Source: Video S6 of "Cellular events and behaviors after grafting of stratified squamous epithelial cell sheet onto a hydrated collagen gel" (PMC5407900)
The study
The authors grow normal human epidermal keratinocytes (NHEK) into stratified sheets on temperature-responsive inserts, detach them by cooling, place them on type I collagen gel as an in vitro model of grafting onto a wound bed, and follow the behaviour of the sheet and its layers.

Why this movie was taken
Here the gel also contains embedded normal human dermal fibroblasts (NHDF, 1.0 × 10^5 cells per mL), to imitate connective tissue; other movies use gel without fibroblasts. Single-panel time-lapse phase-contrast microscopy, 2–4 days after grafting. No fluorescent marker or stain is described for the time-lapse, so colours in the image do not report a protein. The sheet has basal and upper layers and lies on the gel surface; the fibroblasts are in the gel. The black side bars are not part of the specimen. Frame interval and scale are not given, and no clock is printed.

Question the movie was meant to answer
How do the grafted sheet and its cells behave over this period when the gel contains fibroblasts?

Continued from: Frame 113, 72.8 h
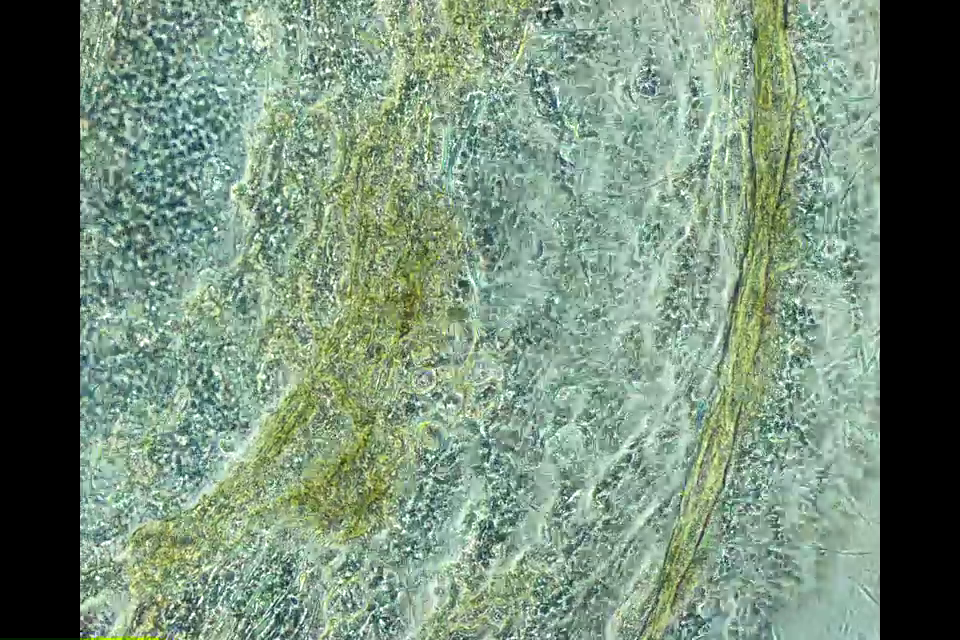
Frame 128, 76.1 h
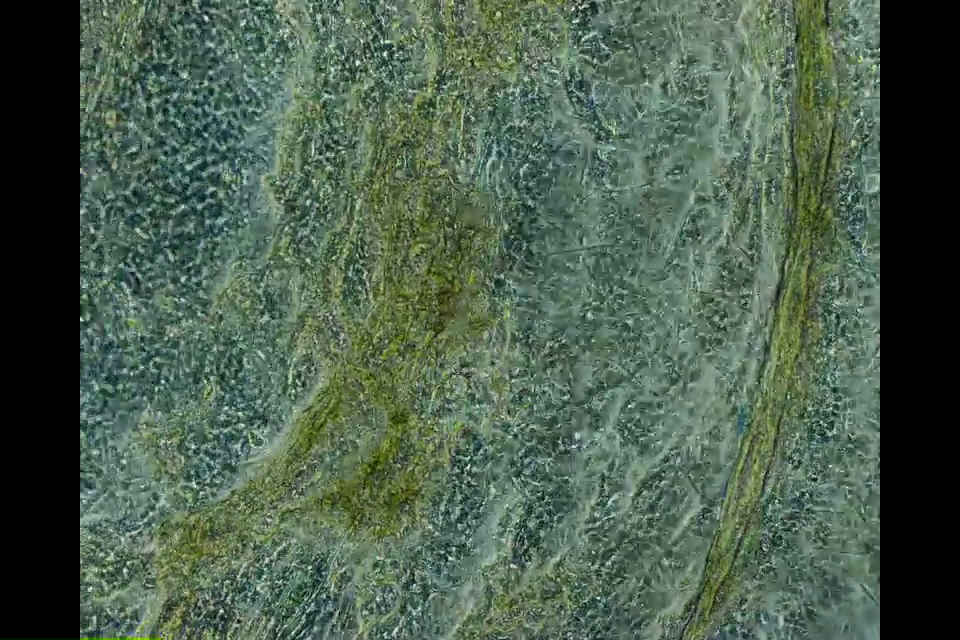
The graft keeps crawling outward over several steps, and its layers lengthen a little more. The marginal band and the speck beside it travel farthest, while the rear border of the dense upper material follows about three-quarters as far. This extends the graded lag and again fits traction that is stronger toward the edge, passed backward through junctions that yield slightly.

The small cells exposed behind that border move about as far as the border. No bare gel opens as more of them come into view, so the lower epithelium apparently stays continuous, perhaps by spreading, rearranging or drawing cells from farther back. Division could contribute but cannot be seen.

Along the upper and middle edge, the basal fringe now reaches the limit of the field, so its gain on the band can no longer be judged there. Fine spindle lines show through the thinner sheet, probably fibroblasts beneath it. The rounded interior cells fade only as the light dims, so shedding remains unproven.

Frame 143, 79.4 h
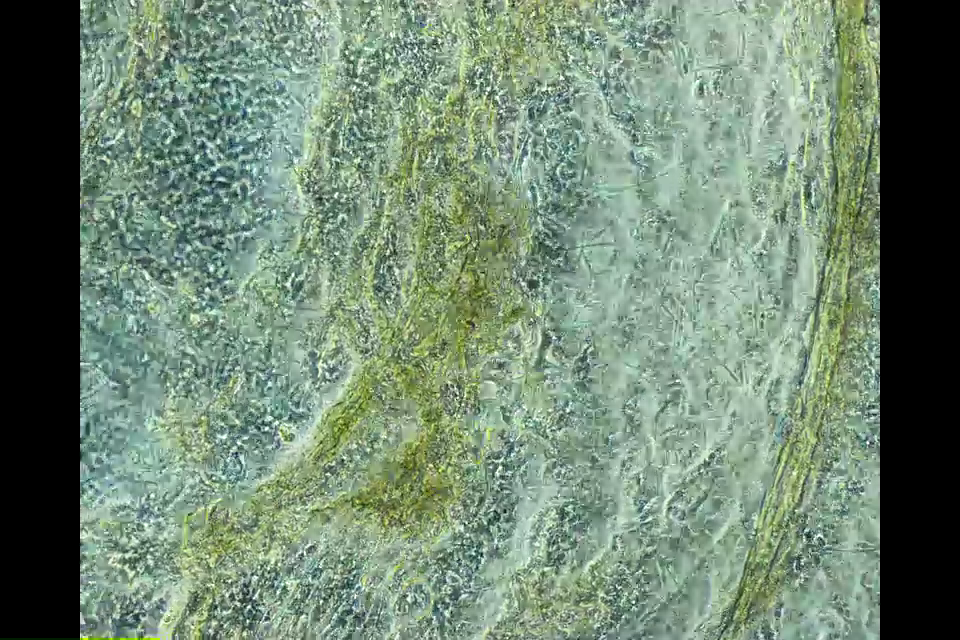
The graft keeps crawling outward with its mild front-to-back lengthening preserved. The advance is even from step to step but slower than before: the marginal band and the speck behind it travel farthest, and the rear border of the dense upper material a little under three-quarters as far. The layers therefore seem to keep yielding slightly under traction that is strongest toward the edge. The deepest cells also move partly sideways along the edge, by about half their outward distance, so the flow fans out rather than following the front in straight files. No tear opens in the thinner sheet, so junctions probably still hold while cells spread or rearrange.

In that thinner region, one straight, spindle-like line nearly keeps its place while sheet features pass it, good evidence for a fibroblast in the gel beneath. A nearby oblique streak instead rides with the sheet, so some of the lines are probably folds or stretched keratinocytes.

The band now nears the field limit, so little of the basal fringe can be judged. The dense material looks looser, but brighter light could explain that.

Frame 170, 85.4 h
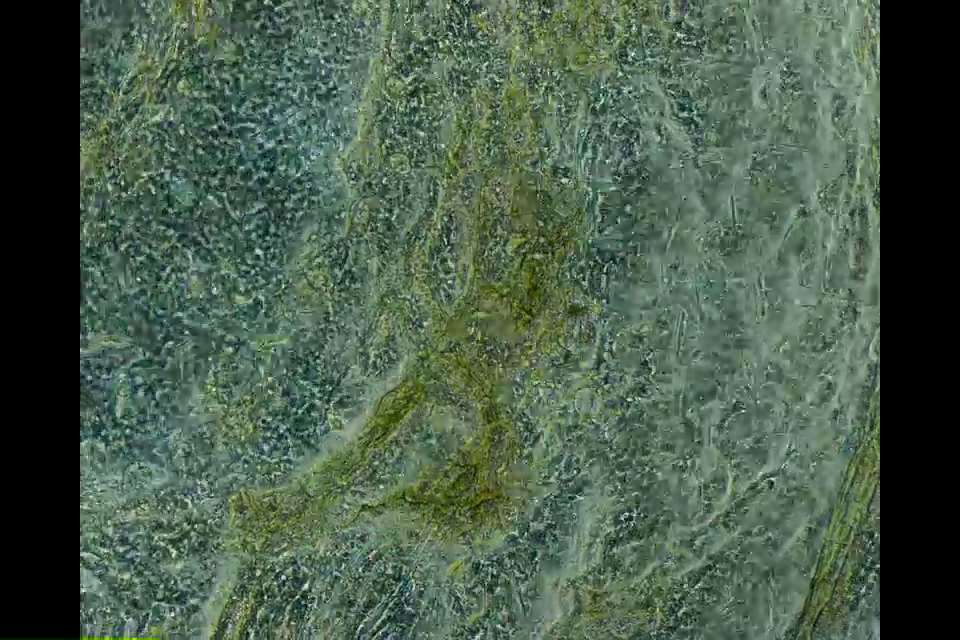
The graft keeps crawling outward and continues to lengthen, while its pace gradually falls. The marginal band travels farthest, the dense upper material less, and its rear border nearly three-quarters as far as the band. This third similar interval suggests sustained yielding: basal traction still appears stronger toward the edge, while junctions draw the interior along. The deepest cells again drift sideways along the edge as well as outward, so the sheet is fanning as it spreads.

The upper material itself is also rearranging. The strands on either side of a pale window move slightly apart, and the window stays visible as the light dims, so the looser look I noted earlier was probably not just brightness. Upper-layer cells may be drawing into cords, thinning or loosening over the lower epithelium; shedding remains unproven. Small cells remain packed behind the rear border, and no bare gel opens in the thinner sheet.

Most of the upper band and all of its fringe have left the field, so the leading cells and their fibroblast encounters can no longer be followed there.

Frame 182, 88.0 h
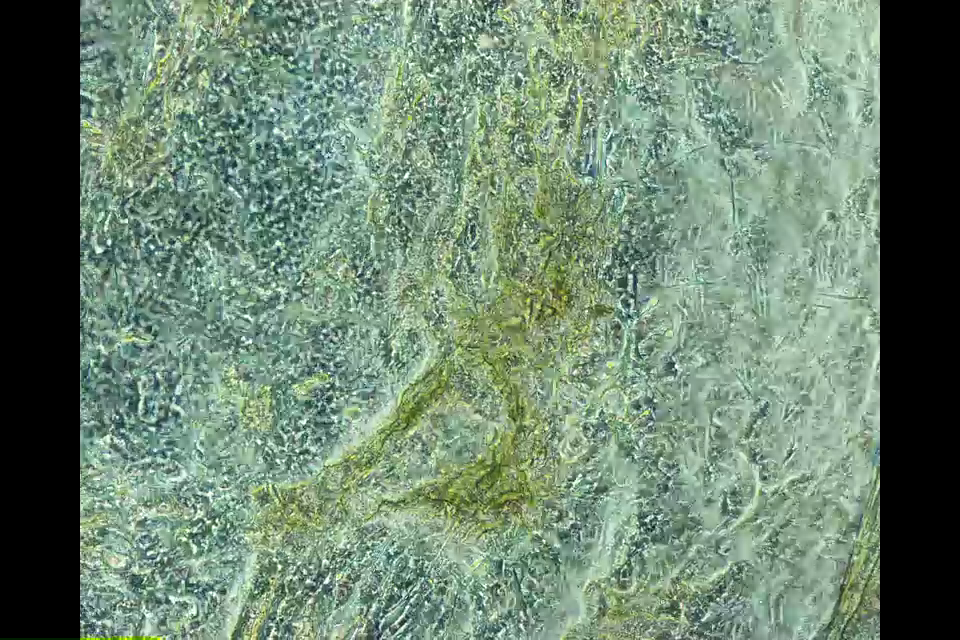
The graft keeps crawling outward in even steps, with its layers coupled. The leading sheet again travels farthest and the rear border of the dense upper material about three-quarters as far, so basal traction probably still draws the interior forward through junctions that yield slightly. Under the thinner sheet, a straight, spindle-like line stays almost in place while branched sheet streaks pass it, again fitting a gel-embedded fibroblast that the keratinocytes cross without dragging.

Behind the rear border, a bright sliver appears to break this shared motion: it shifts sideways and farther than a thick patch beside it, changes orientation, then travels more nearly with the sheet. It is probably a loose flake of upper-layer cells, the best hint so far of weakened attachment, though it could be debris and its release was not seen. A small oval body against the rear border, by contrast, rides with the sheet and is a separate object.

The pale window among the upper strands persists. More thin lines and curved outlines emerge as the light brightens, so they are not evidence of new cells. The lower epithelium shows no opening.

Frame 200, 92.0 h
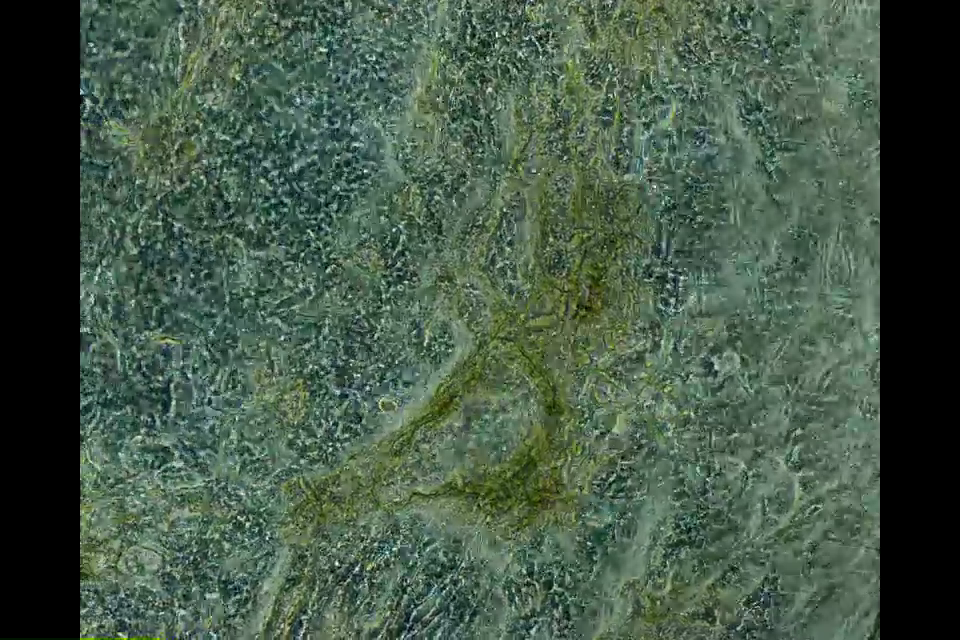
The graft keeps crawling outward, and it still gives way slightly from front to back. Sheet features ahead of the dense material move farthest, and its rear border covers about four-fifths of that distance, a somewhat gentler lag than before. The pale window between the upper strands widens only marginally. Basal traction therefore probably still draws the interior forward, with a little of the strain taken up as upper layers part or thin above a lower epithelium that shows no opening. Cells far behind the rear border now move at least as fast as the border itself, so the deepest tissue is no longer falling behind.

The bright sliver behind the rear border vanishes abruptly. The small oval body against that border is not the same object: both were visible together before the sliver left, and the oval body moves at about the sheet's pace throughout. The sliver was probably a loose flake of upper-layer cells or debris that floated off, while the oval body seems attached.

Nearby patches and packed small cells travel together, so any loosening is local. The marginal band has almost left the field, and dimming hides the fibroblast-like lines beneath the sheet.

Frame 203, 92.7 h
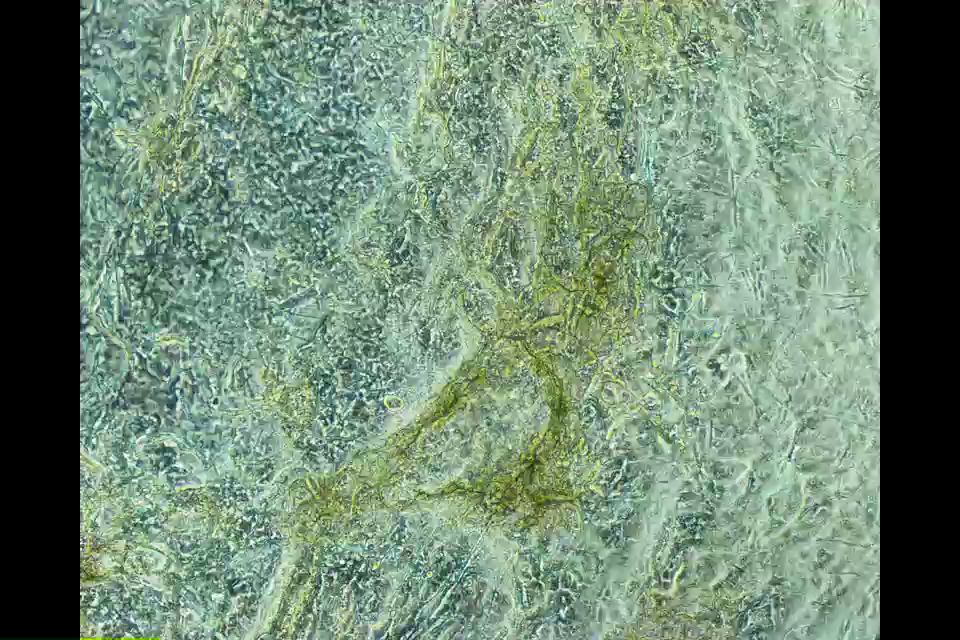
The graft takes another short step over the collagen, with its layers still travelling together. The dense upper strands, the patches behind their rear border and a rounded outline farther back all shift outward by similar small amounts. Any front-to-back difference is too small to measure here, so this interval neither adds to nor weakens the earlier evidence for yielding under basal traction.

The small oval body beside the rear border moves with the sheet and keeps its place next to the strand. It is therefore at least loosely attached now, whether it is a flake of upper-layer cells or debris. The pale window between the strands stays open without clearly widening, and the lower epithelium shows no gap.

Large curved outlines and a second bright sliver behind the border stand out more strongly, but faint versions were already there, so the brighter light explains them better than new shedding or differentiation. Fine lines reappear in the thinner sheet; some are probably underlying fibroblasts.

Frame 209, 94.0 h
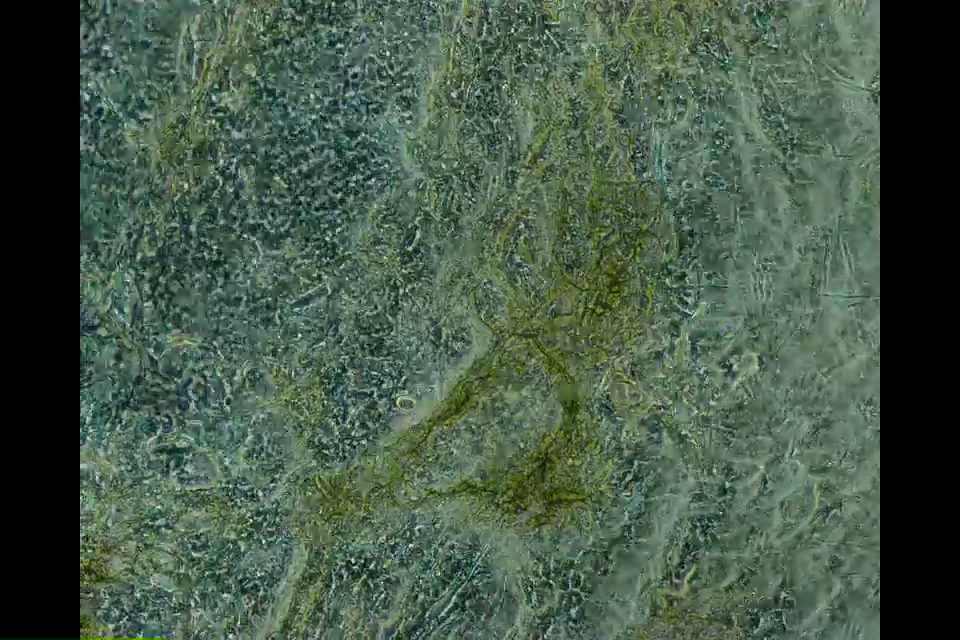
The graft takes two similar steps over the collagen, still as a coupled multilayer. The oval body, the dense strand it rests against, the strands around the pale window and the patches farther back all shift outward by nearly the same distance. Any front-to-back lag is within measuring error, so junctions probably still spread basal traction through the layers without measurable extra stretch here. The first step occurs with little brightness change and the second as the light dims, so this movement is not just an effect of brightening.

The oval body has now kept its place beside the strand through successive steps, which supports attachment to the upper layer, although it could still be debris. The pale window does not clearly widen, and no bare gel opens behind the strands.

Ahead of the dense material, a thin horizontal line stays almost in place as sheet features advance, probably another gel-embedded fibroblast being crossed without dragging. A ring-like outline in the interior is clearer, but the changed light could have revealed it.

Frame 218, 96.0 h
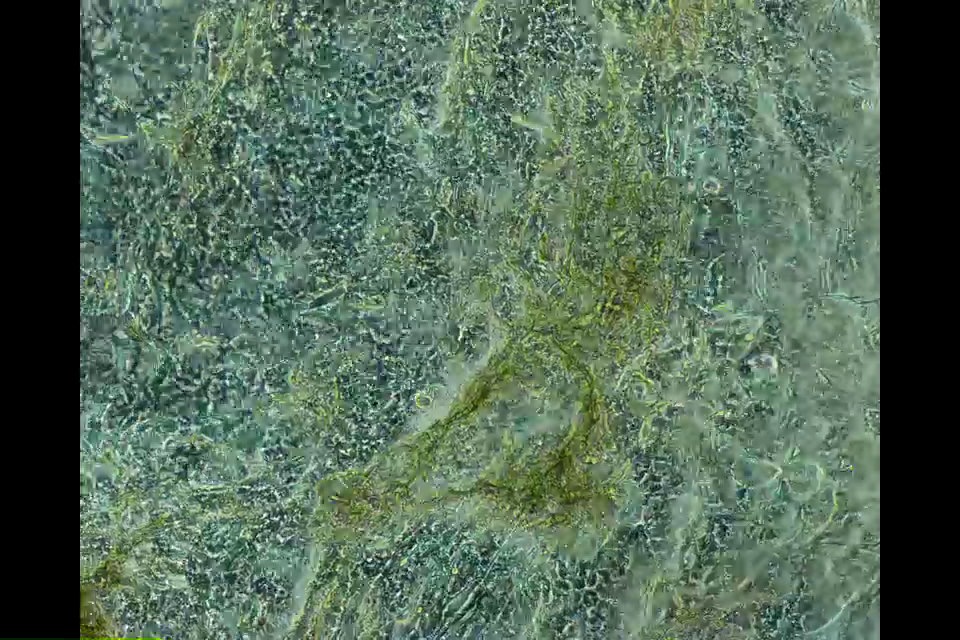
At four days after grafting, the sheet is still crawling over the collagen, and its dense upper layers now move as one piece. The strands on both sides of the pale window, the oval body beside the rear border and the cells far behind it all cover the same distance, so the window does not widen. Only the thinner sheet ahead moves slightly farther, by about a tenth. The strain that had been drawing the layers out has therefore nearly stopped building here, probably because the leading tissue has slowed toward the pace of the interior. Why it slows cannot be seen; weaker traction or distance from the departed front are possible. Movement continues in each step, through brightening and dimming, and the lower epithelium shows no gap.

Two thin slivers appear abruptly over the interior, and one seen earlier in this interval may have shifted between frames, independently of the sheet. They are probably loose flakes of upper-layer cells, modest support for weakened attachment, but drifting debris is possible and no release was seen. A small ring ahead of the dense material travels with the sheet, possibly a rounded cell; division is unproven.

A horizontal line again nearly keeps its place, so the keratinocytes still probably cross gel-embedded fibroblasts without dragging them.

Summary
The graft works as a coupled, stratified epithelium. Basal keratinocytes probably grip the collagen and crawl, while cell junctions carry the upper layers with them. At 48 h a narrow basal fringe already lies beyond the thick margin, which is probably folded upper layers. At first the interior moves faster than this margin, which reaches the same pace by about 54 h, so the sheet behind it is briefly compacted. Until about 59 h margin and interior advance at the same pace over fibroblasts that mostly hold their places. By 65 h the fringe is gaining on the margin as a broad, cohesive front, and the interior starts to lag. The rear of the dense upper material covers about four-fifths of the margin's distance at 71 h and nearly three-quarters from 76 to 88 h, so the sheet lengthens, and its deepest cells fan sideways. The advance also slows: near the margin by about a quarter between 70 and 88 h, and in the deep interior by nearly half from its early pace. A window among the upper strands, visible by 73 h, widens by about 15% until 92 h and then holds. By 94–96 h the dense layers move as one and stretching has nearly ceased, with no visible gap in the lower epithelium. The apparent standstills are not biological: each image is held for three frames.

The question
The movie answers this partly. With fibroblasts in the gel, the grafted sheet expands persistently over the collagen as a cohesive multilayer: its basal front outpaces the margin (54.2, 65.5 and 70.1 h), and its upper layers ride along, stretch slightly and rearrange (71.4, 85.4 and 92 h). Keratinocytes pass over fibroblasts, which show no mass movement toward the graft; one slender cell was carried or crawled ahead of the front at 58–59 h. The movie alone cannot show whether fibroblasts speed, slow or redirect the sheet. In the paper's fibroblast-free movie of the same days, a sheet also advances cohesively, and moved about a third less per image early on, but that is one field of another graft and does not establish an effect. Basal cells under the upper layers are mostly hidden, the leading edge leaves the field, and without a stated scale or interval the true speed is unknown. Division, differentiation and shedding are not established.

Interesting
First, the sheet passes from compaction to stretch to nearly uniform motion. Early motion may arise across the interior, as coordinated locomotion can in keratinocyte sheets without a wound edge [PMC6131553]; later, traction may dominate near the edge, as in advancing kidney epithelial monolayers, where front cells pull harder than cells many rows behind [PMC7591531]. I am confident of the motion, less of its cause. Traction-force microscopy, and blocking integrins or myosin, could test it; cutting the sheet behind the margin would show whether the front needs the interior.

Second, keratinocytes cross most fibroblast sites without visibly dragging those cells or the gel, yet one cell beside the front moved with it. Deep fibroblasts may be shielded while surface ones are pushed. I am moderately confident, since few fibroblasts can be followed beneath the sheet. Labelled fibroblasts, collagen beads and confocal depth imaging would test this, alongside fibroblast-free gel.

Third, the window in the dense upper material widens only while the sheet stretches, as the lower epithelium stays continuous, and loose slivers appear nearby. Upper layers may part under strain and begin to detach. The widening is fairly secure; detachment is tentative, as the slivers could be debris. Layer-specific labels, desmoglein and involucrin staining of sections, and collecting released cells would test it.

